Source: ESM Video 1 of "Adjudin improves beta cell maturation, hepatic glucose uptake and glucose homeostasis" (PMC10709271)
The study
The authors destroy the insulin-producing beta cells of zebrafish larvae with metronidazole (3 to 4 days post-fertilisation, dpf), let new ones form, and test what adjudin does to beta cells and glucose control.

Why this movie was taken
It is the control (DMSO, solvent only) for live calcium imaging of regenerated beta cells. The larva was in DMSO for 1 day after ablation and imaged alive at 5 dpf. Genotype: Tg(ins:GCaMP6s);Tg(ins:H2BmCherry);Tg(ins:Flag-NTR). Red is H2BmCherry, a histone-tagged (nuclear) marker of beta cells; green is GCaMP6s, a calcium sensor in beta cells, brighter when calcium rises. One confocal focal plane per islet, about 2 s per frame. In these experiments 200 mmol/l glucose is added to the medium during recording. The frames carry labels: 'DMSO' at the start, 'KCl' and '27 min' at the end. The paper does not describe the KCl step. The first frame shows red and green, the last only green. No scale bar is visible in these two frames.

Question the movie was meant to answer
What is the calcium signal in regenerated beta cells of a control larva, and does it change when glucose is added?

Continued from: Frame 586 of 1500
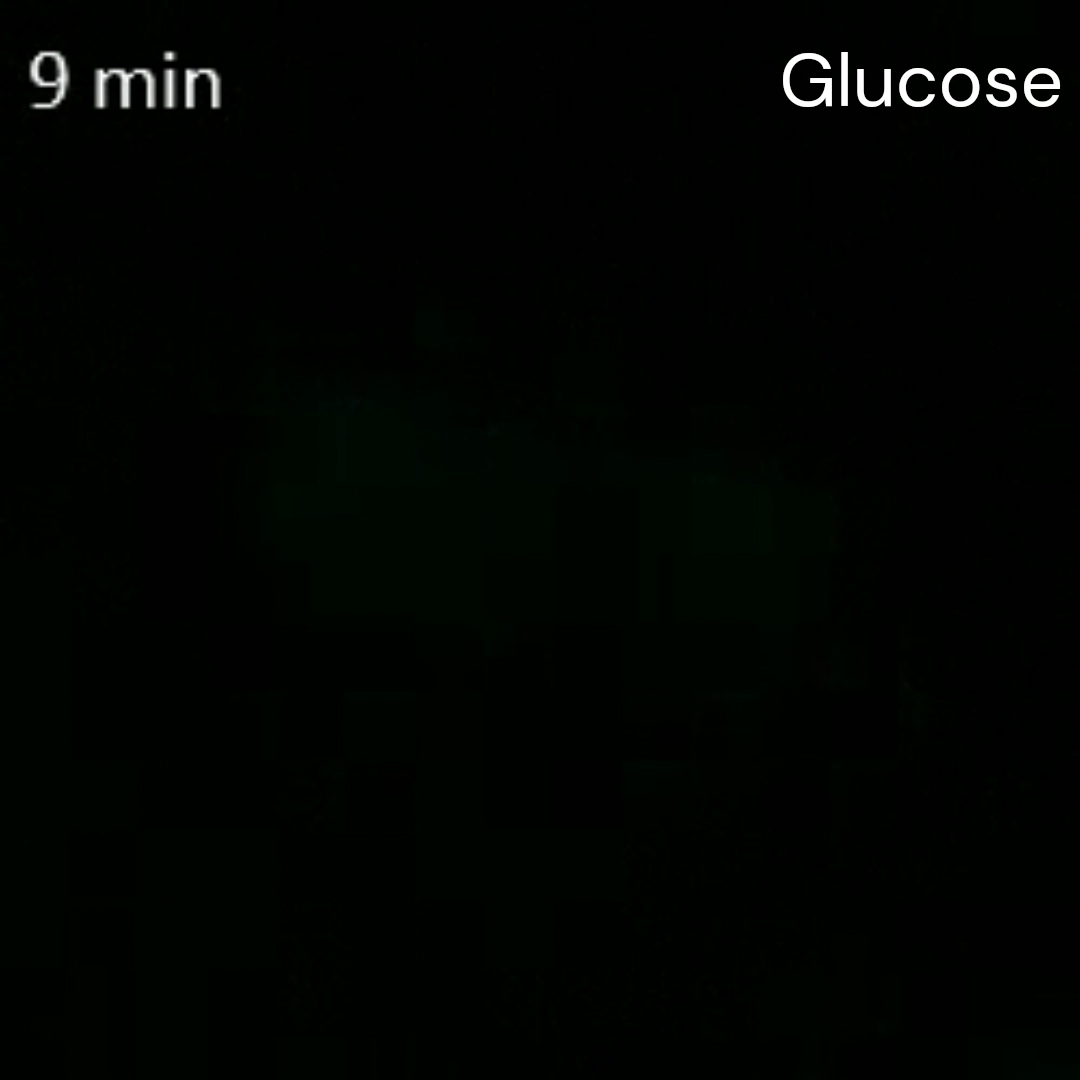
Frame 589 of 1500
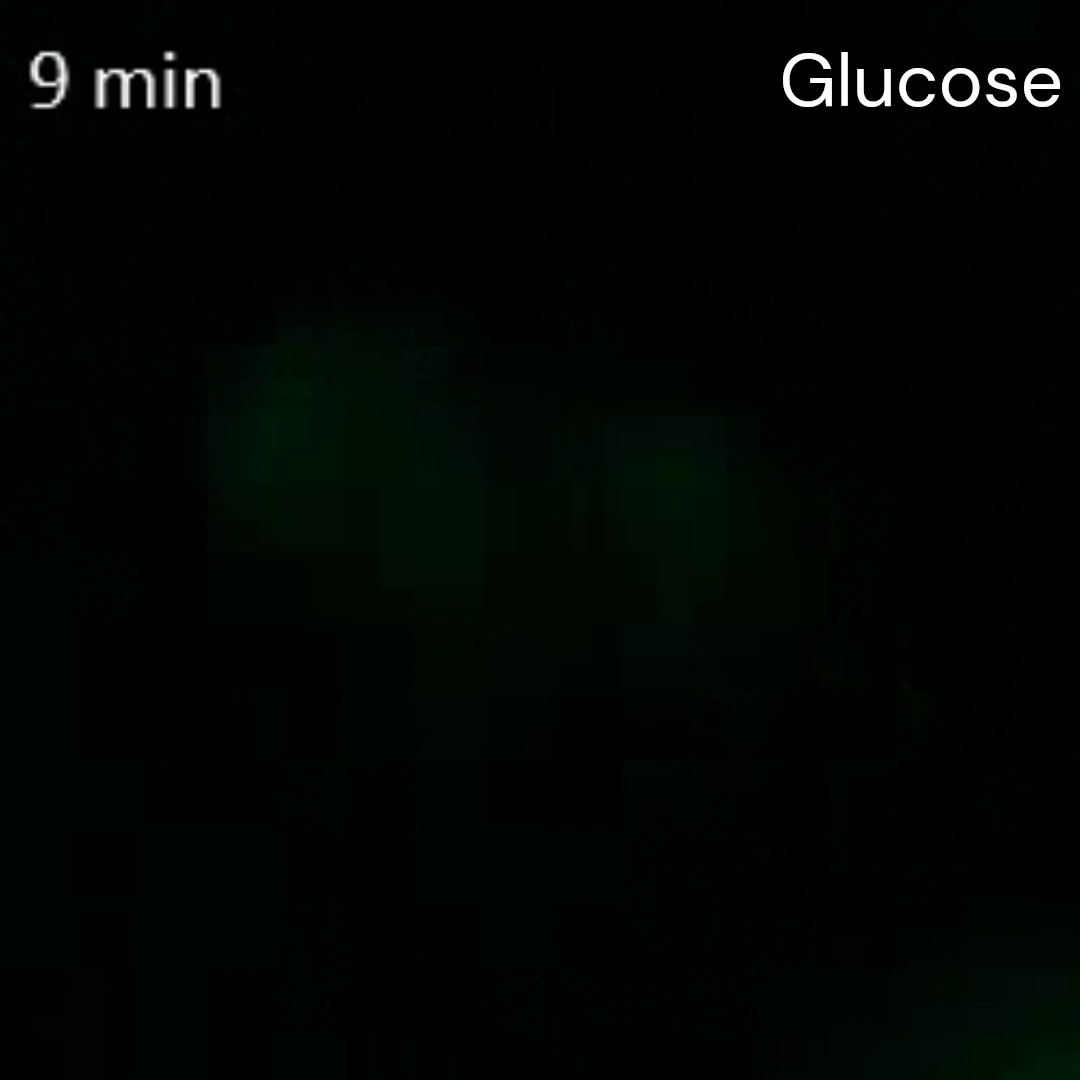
The beta cells are coming back into the focal plane a few seconds after they vanished, and this is probably not yet a calcium response to glucose. GCaMP6s reappears as faint, blurred patches over the left and right groups together, still well below the baseline before glucose, and the tissue at the edge outside the islet brightens with them. That tissue is probably autofluorescent gut or yolk, where the insulin promoter should be off, so its signal should not follow beta cell calcium. Its return alongside the islet supports the earlier reading that the larva or the focus moved, and argues against glucose having lowered calcium or killed cells.

The left group is now at least as visible as the right, whereas the right dominated when the glucose label appeared. The plane may be cutting the islet at a different depth, so comparing groups is unsafe until focus settles. A small calcium rise hidden within this recovery cannot be excluded.

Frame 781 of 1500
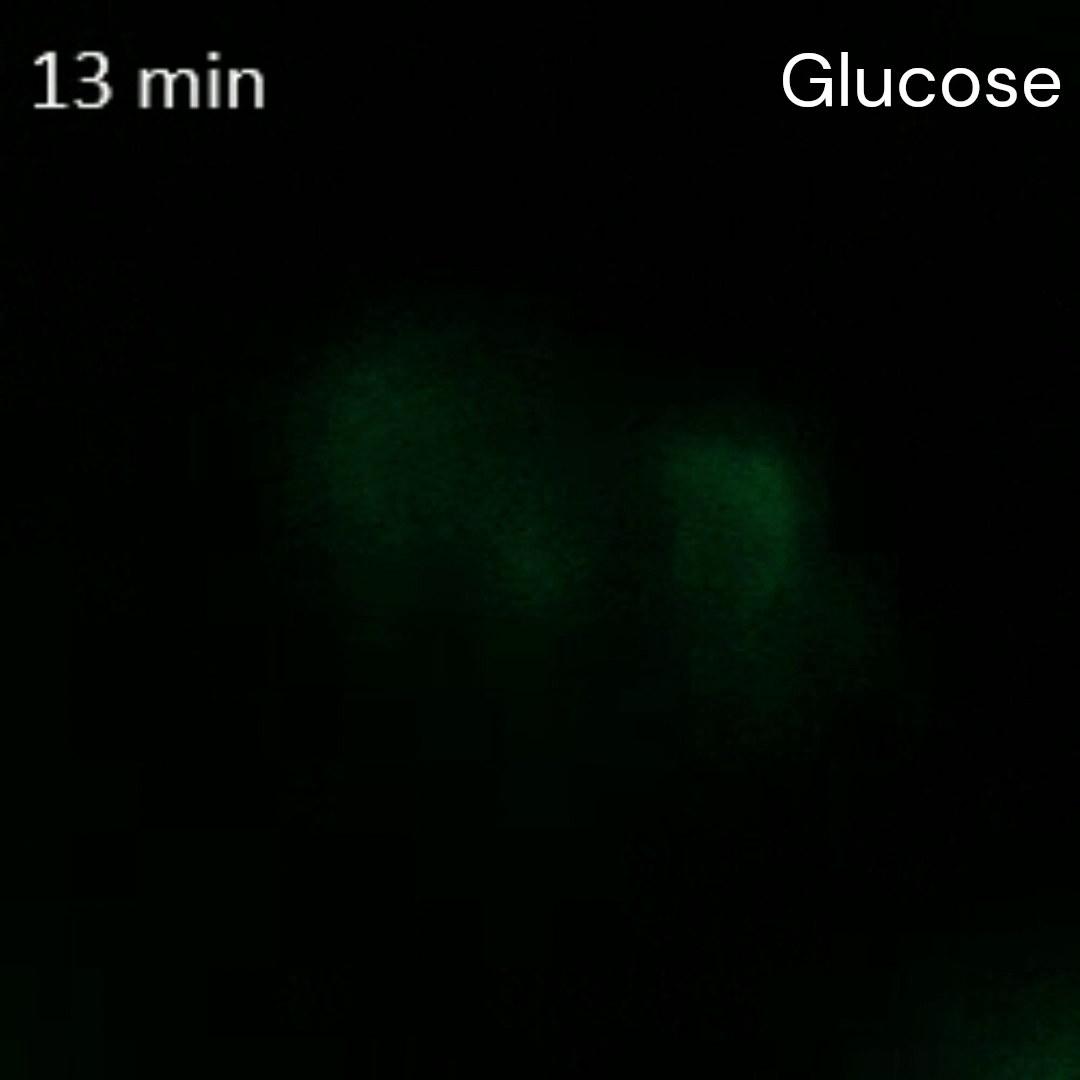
The regenerated beta cells are back in view and show no strong, islet-wide calcium response during about four minutes in glucose, but some may have shifted slightly. Within the 9 min mark GCaMP6s returns to the left crescent, the central patch and both parts of the right-hand group, so the cells had survived and had only left focus. The left and central cells come back brighter than before: their combined signal is about a quarter higher than in the preceding minutes, while the right-hand group is unchanged. A modest glucose-driven calcium rise would fit. So would a new focal depth, because the step coincides with the disturbance and the left crescent had been almost as bright when recording began.

From 10 to 13 min the left crescent fades and blurs again, while the upper right-hand group brightens gradually to slightly above its earlier level. Beta cells differ in glucose threshold and weak coupling would keep a response local, but a tilting focal plane is at least as likely.

In other work on larvae, glucose delivered indirectly reached only some beta cells, after seconds to minutes (PMC6300091), so a weak, patchy rise would not be surprising.

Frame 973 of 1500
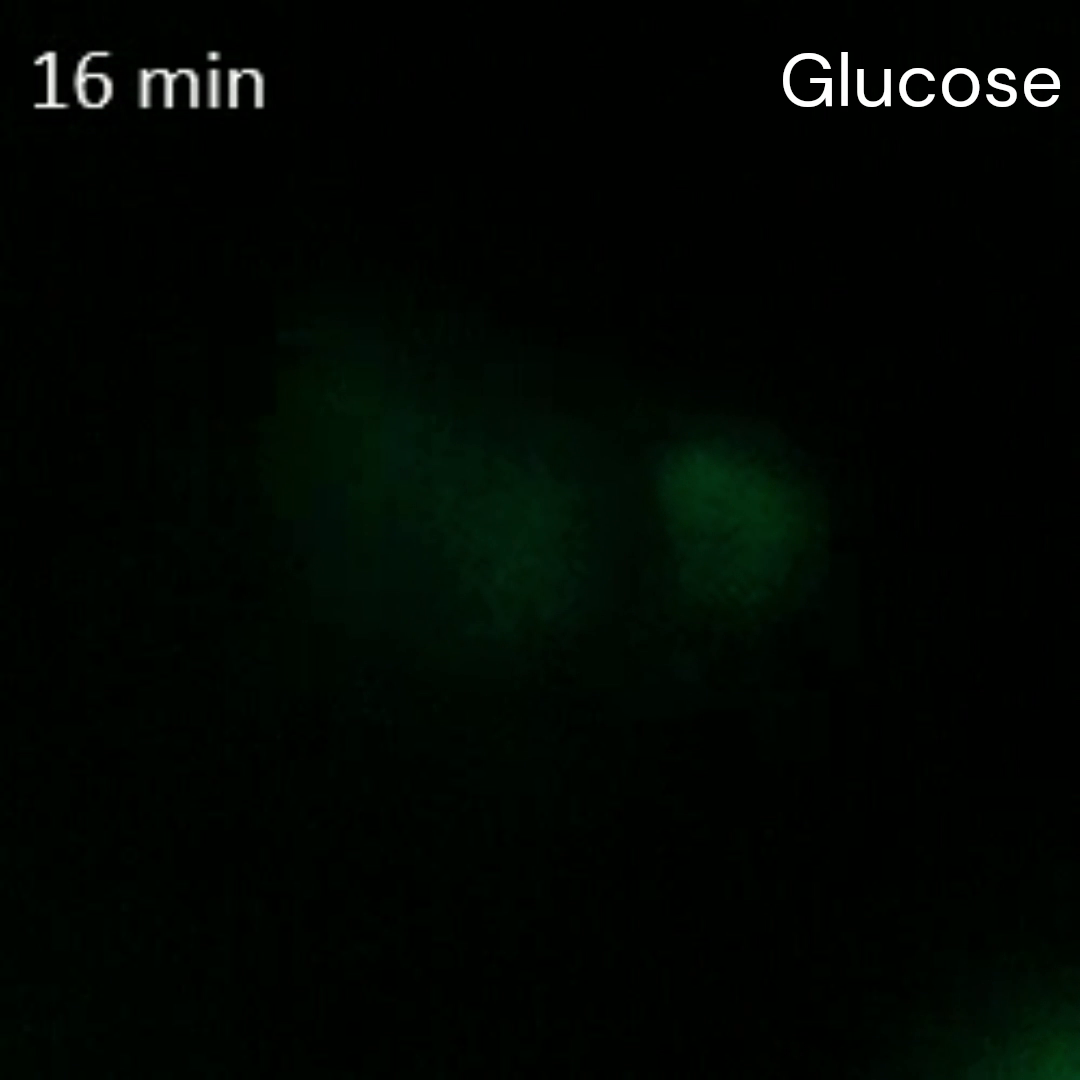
After about eight minutes in glucose, the beta cells still show no clear calcium rise. In the upper right-hand group GCaMP6s stays at much the same level from 13 to 16 min, so the earlier slight brightening has not grown into a strong response. A small, steady plateau remains possible. Near 15 min this signal looks like a rim around a dimmer centre, probably the cytoplasm of one cell around its nucleus.

The left and central cells nearly disappear at the start of the 15 min mark and stay faint for about a minute, as the islet shifts and the tissue outside it brightens. They return only as a broad blur by 16 min, so movement or focus explains this better than falling calcium, and only the right-hand cell or cells can be followed throughout.

Larval zebrafish beta cells that formed normally already answer intravenous glucose at 3 to 5 dpf (PMC6300091), so age alone would not explain silence. Newly regenerated cells may still couple glucose metabolism weakly to KATP closure, as immature rodent cells do, but poor glucose delivery or low sensor levels would look the same.

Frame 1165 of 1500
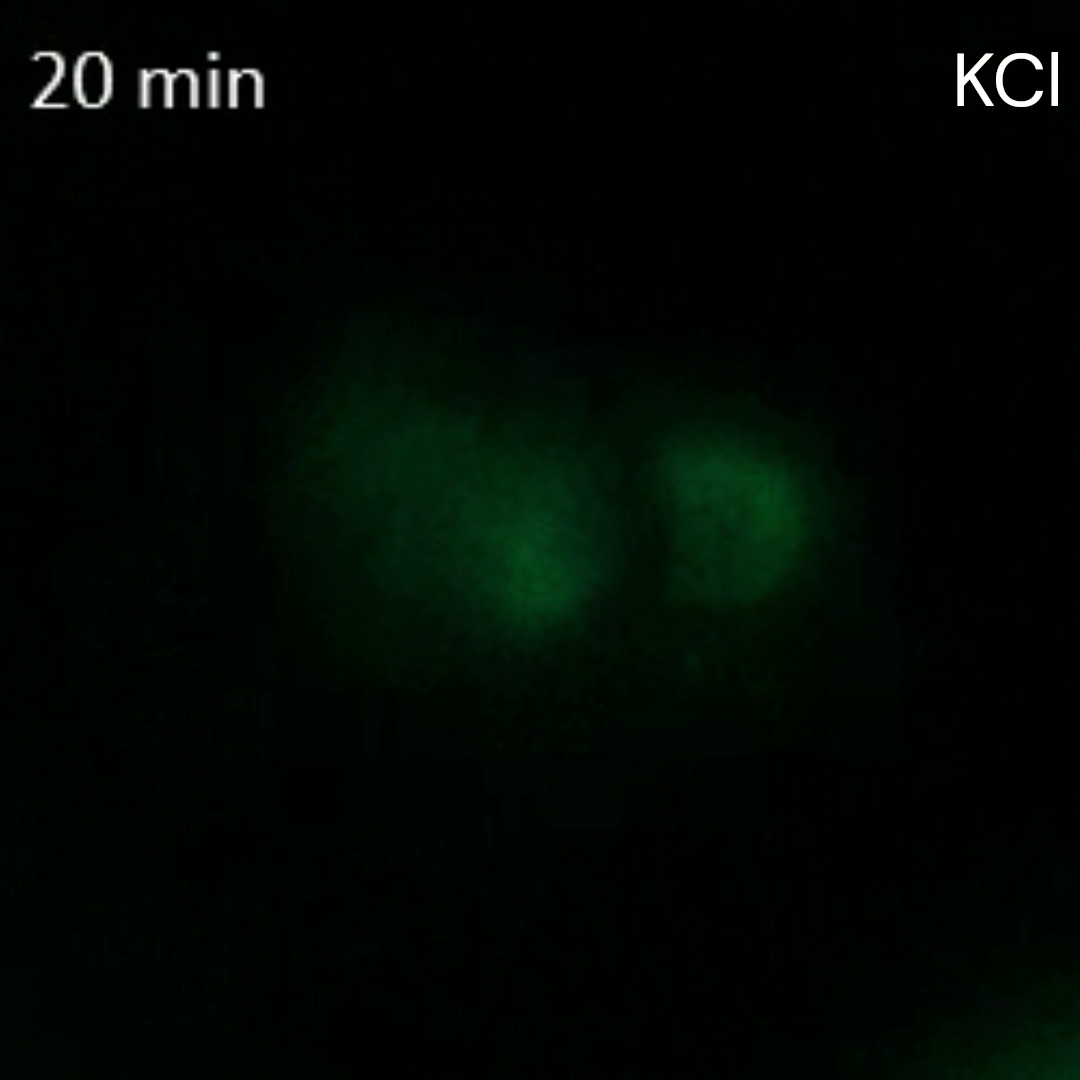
The beta cells are probably beginning to take up calcium as KCl depolarises them. First the islet settles back into focus by about 17 min, and for the last minute of glucose GCaMP6s is flat in the left, central and right-hand cells. Nearly ten minutes of glucose thus ended without a clear rise in progress.

Within about fifteen seconds of the KCl label, which appears in the 18 min mark, the central patch steps up by about a quarter, with a smaller step on the left. All three then climb slowly: by 20 min the central patch has gained about 60 percent and the left and right-hand cells roughly a quarter to a third. The islet hardly moves and the tissue outside stays steady during this climb, so refocusing is an unlikely cause, although the small first step comes with slight sharpening.

Raised external potassium weakens the gradient that keeps the membrane negative, opening voltage-gated calcium channels without glucose metabolism. Isolated islets usually respond abruptly; the slow, uneven rise could reflect KCl diffusing through the larva's tissues. If real, it shows that some cells have working calcium entry and enough sensor, placing the weak glucose response upstream or in glucose delivery.

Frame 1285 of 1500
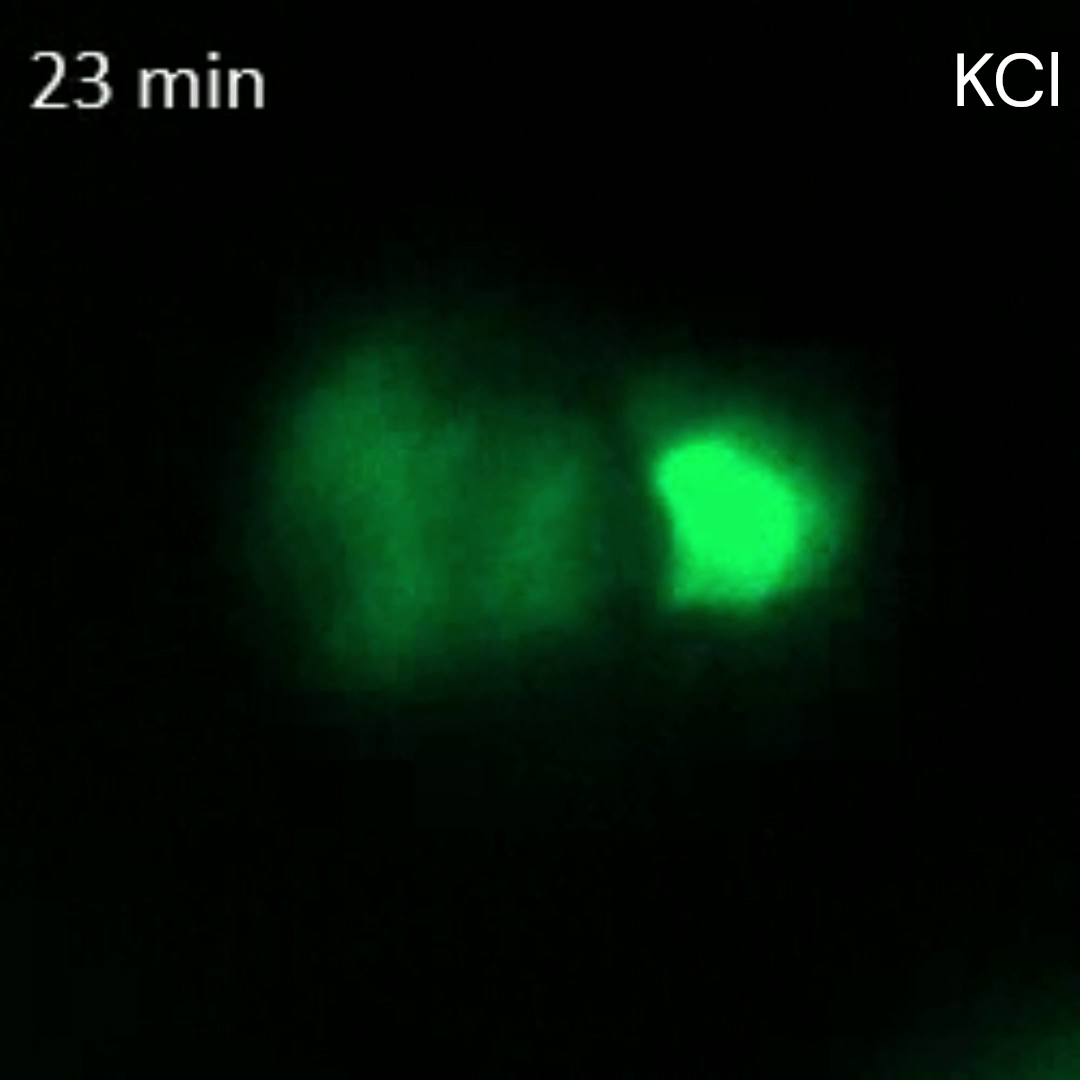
The beta cells are now taking up calcium strongly, the first unmistakable response in this larva. In the right-hand cell or tight group, GCaMP6s accelerates: it doubles in about a minute from 21 min, then nearly doubles again in about half a minute, until the display saturates around the turn to 23 min, hiding the true peak. The left group follows, creeping up through 22 min and then nearly doubling within a few seconds as the right-hand signal saturates. The central cells, level from 20 to 21 min, rise again from 22 min but gain less. The right-hand outline hardly changes and the tissue outside brightens by only about a third, so refocusing cannot explain a roughly fivefold increase.

The accelerating climb would fit potassium building up around the islet until depolarisation opens many voltage-gated calcium channels. The near-simultaneous late step could reflect this shared stimulus, without requiring coupling between cells.

The right-hand cells clearly have working sensor and a route for raising calcium, so their weak glucose response probably reflects poor glucose delivery or coupling before depolarisation. With glucose probably still present, a delayed contribution from it remains possible.

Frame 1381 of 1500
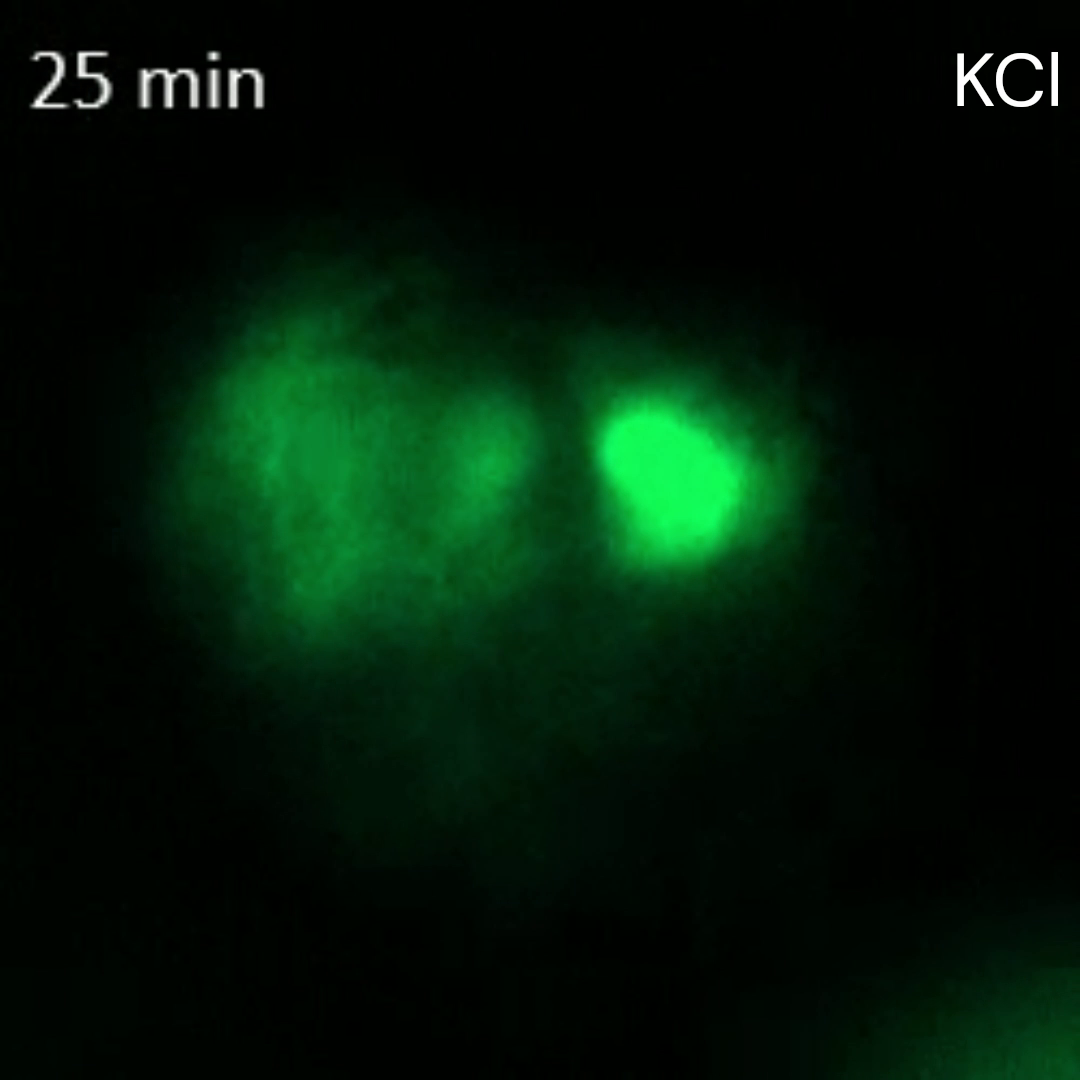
The beta cells hold calcium high through 25 min, about two minutes after the surge, though not perfectly level. In the right-hand cell or tight group GCaMP6s stays saturated, which could hide partial declines. The left group brightens further early in the 23 min mark, then dips by about a fifth and recovers, and does so again in the 24 min mark. Each dip lasts only some tens of seconds, the central cell and the right-hand rim dim slightly with it, and the islet neither slides nor does the tissue outside change. Small shared calcium oscillations could do this; a slight depth change is the alternative.

A plateau fits potassium holding the membrane depolarised: L-type calcium channels inactivate only partly, and the remaining entry probably balances removal by pumps. Calcium overload in stressed cells would look similar.

From about 24 min a faint, diffuse GCaMP6s haze grows below the islet, where the brightest two-lobed nucleus lay. A cell out of focus there may be responding late, though scattered light from the bright cells could contribute.

The central patch becomes more distinct by 25 min just as the islet shifts and the tissue outside brightens, so a new focal plane is as likely there as a late calcium rise.

